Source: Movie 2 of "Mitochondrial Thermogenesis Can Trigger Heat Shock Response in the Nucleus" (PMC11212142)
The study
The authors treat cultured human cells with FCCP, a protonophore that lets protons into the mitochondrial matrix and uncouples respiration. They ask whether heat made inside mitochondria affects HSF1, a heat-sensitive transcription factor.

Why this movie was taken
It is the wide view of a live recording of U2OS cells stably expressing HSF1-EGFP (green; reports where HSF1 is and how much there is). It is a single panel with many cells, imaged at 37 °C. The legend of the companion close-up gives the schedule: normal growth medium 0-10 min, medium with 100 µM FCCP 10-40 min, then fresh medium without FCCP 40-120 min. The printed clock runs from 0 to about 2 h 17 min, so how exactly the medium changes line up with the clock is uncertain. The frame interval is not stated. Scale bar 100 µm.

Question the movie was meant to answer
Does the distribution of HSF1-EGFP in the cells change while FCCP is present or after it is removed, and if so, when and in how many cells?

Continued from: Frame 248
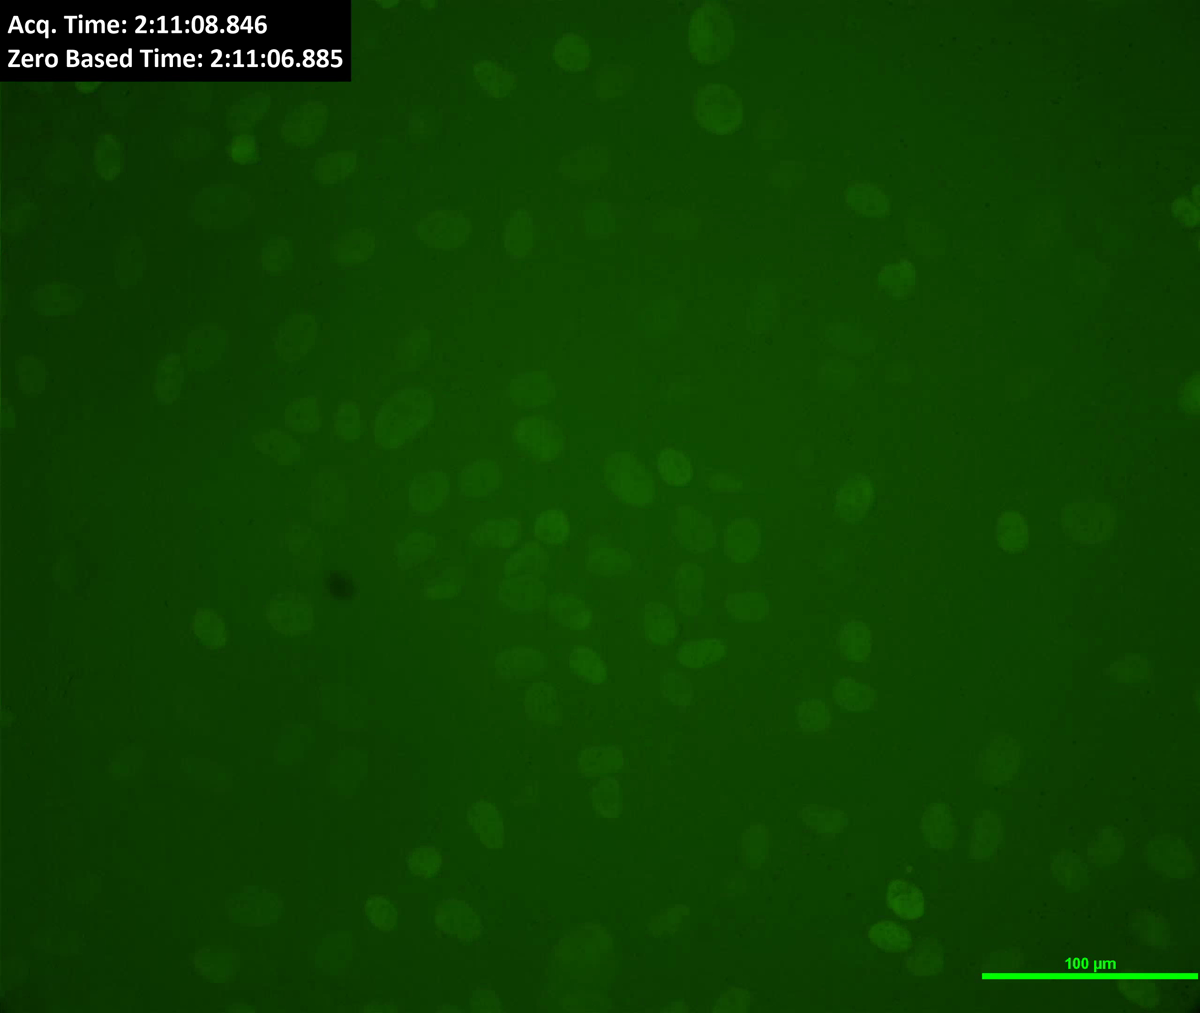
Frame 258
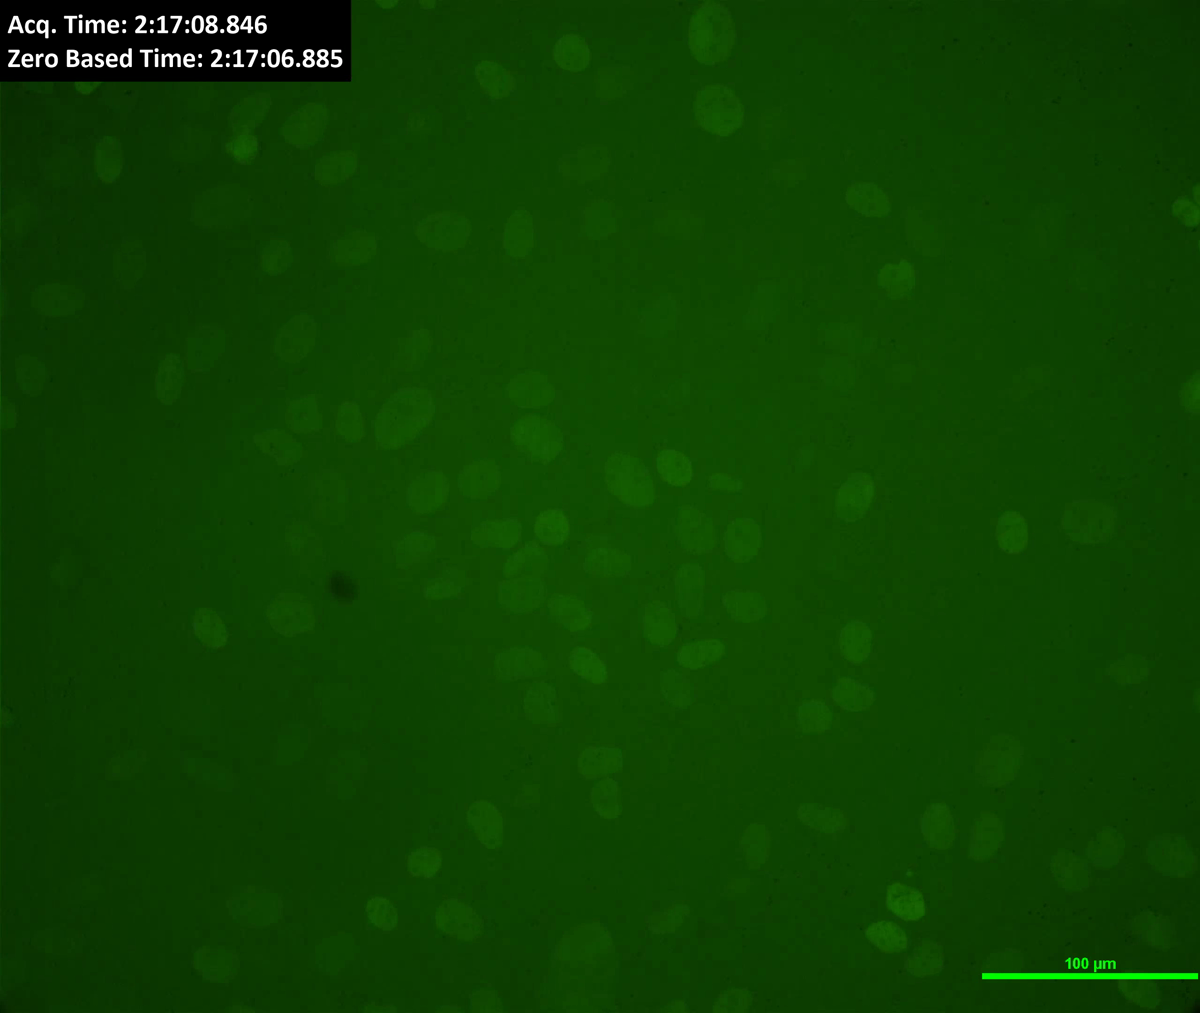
HSF1 ends the recording in its diffuse resting state, roughly 100 minutes after the probable FCCP washout. Over these six minutes no clear foci return in the cluster, at the left edge or in the lower-right pair, and the small brightness changes follow the haze. Seen whole, about 80% of discernible cells clustered HSF1 during FCCP and all responders visibly released it afterward, each within minutes but starting at very different times. That fits a reversible stress signal, probably set by how much misfolded protein occupies the chaperones. Timing alone cannot separate mitochondrial heat from ATP loss, acidification or oxidants.

The compact upper-left cell is still changing: its bright body stretches and tightens again, then looks dimmer and rounder by 2:17:08. No daughter sets separate, so a dying cell remains plausible, but its movement shows it is still active and its fate stays unresolved. The cell lost right of the cluster does not reappear, so transient defocus is less likely than detachment or rupture.

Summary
HSF1 activates chaperone genes under protein stress; chaperones restrain it at rest. Its nuclear foci are probably stress bodies on satellite III DNA, although this movie has no DNA label. Before FCCP, HSF1-EGFP fills nuclei smoothly. FCCP probably enters between 8:31 and 9:46, and the first foci appear by about 14 minutes. About 60% of roughly 100 discernible nuclei carry foci by 27 minutes and about 80% by 37. The nucleoplasm dims as foci grow, so existing HSF1 probably relocates rather than being newly made.

Washout probably falls between 36:46 and 39:08. Foci begin to fade within minutes, about half the nuclei still carry them at 49 minutes, nearly all are clear by 1:07, and the last visible foci are gone by 1:34. Each nucleus typically empties within 2 to 4 minutes once it starts; starting times spread far wider. Nuclei stay diffuse to 2:17. Nucleoplasm brightens as nuclei clear, favouring HSF1 dispersal over degradation. FCCP probably overloads chaperones with misfolded protein, and release follows as they recover. Mitochondrial heat, ATP loss, acidification and oxidants all remain possible triggers, since the movie measures none of them.

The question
Yes: HSF1-EGFP redistributes during FCCP and returns after its removal. Smooth nuclei at 0:00 carry foci by 39:38. At 1:13:38 only two left-edge nuclei keep distinct foci, and 1:54:08 and 2:17:08 show sustained recovery. The shift begins about 4 to 5 minutes after FCCP's probable arrival and reaches about 80 of 100 discernible nuclei; all visible responders eventually recover.

The movie answers this clearly for whether and when. Medium changes are inferred from clock gaps and frame disturbances, and dim or unfocused nuclei make the 80% approximate. It does not identify heat as the cause.

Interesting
Some cells stay smooth under FCCP, including an oval nucleus low in the central cluster, while neighbours cluster HSF1. They may have greater chaperone reserves or less affected mitochondria. The difference is clear, its cause a guess. Imaging membrane potential and ATP in the same cells, then staining HSP70, would test it.

Release behaves like a delayed switch. Two left-edge nuclei hold their foci for over 40 minutes after washout, then lose them together within about 12. Release runs later toward the left although onset does not, so slower washout may contribute, but early responders also tended to release late. The timing is well supported. Faster perfusion, a misfolding sensor and HSP70 inhibition would separate these.

Compact, focus-free cells have different fates. Two nuclei at lower left shrink during FCCP, one to about half its area, and return as oval nuclei after washout, so rounding there is reversible, perhaps energy stress. A third, left of the cluster, shrinks, lifts out of focus near 29 minutes and is lost at 1:43. The cell right of the cluster condensed before FCCP and disappears near 2:10, so FCCP did not start its change. The followed positions make these identities firm. Nuclear, membrane and death dyes would show why their fates differ.

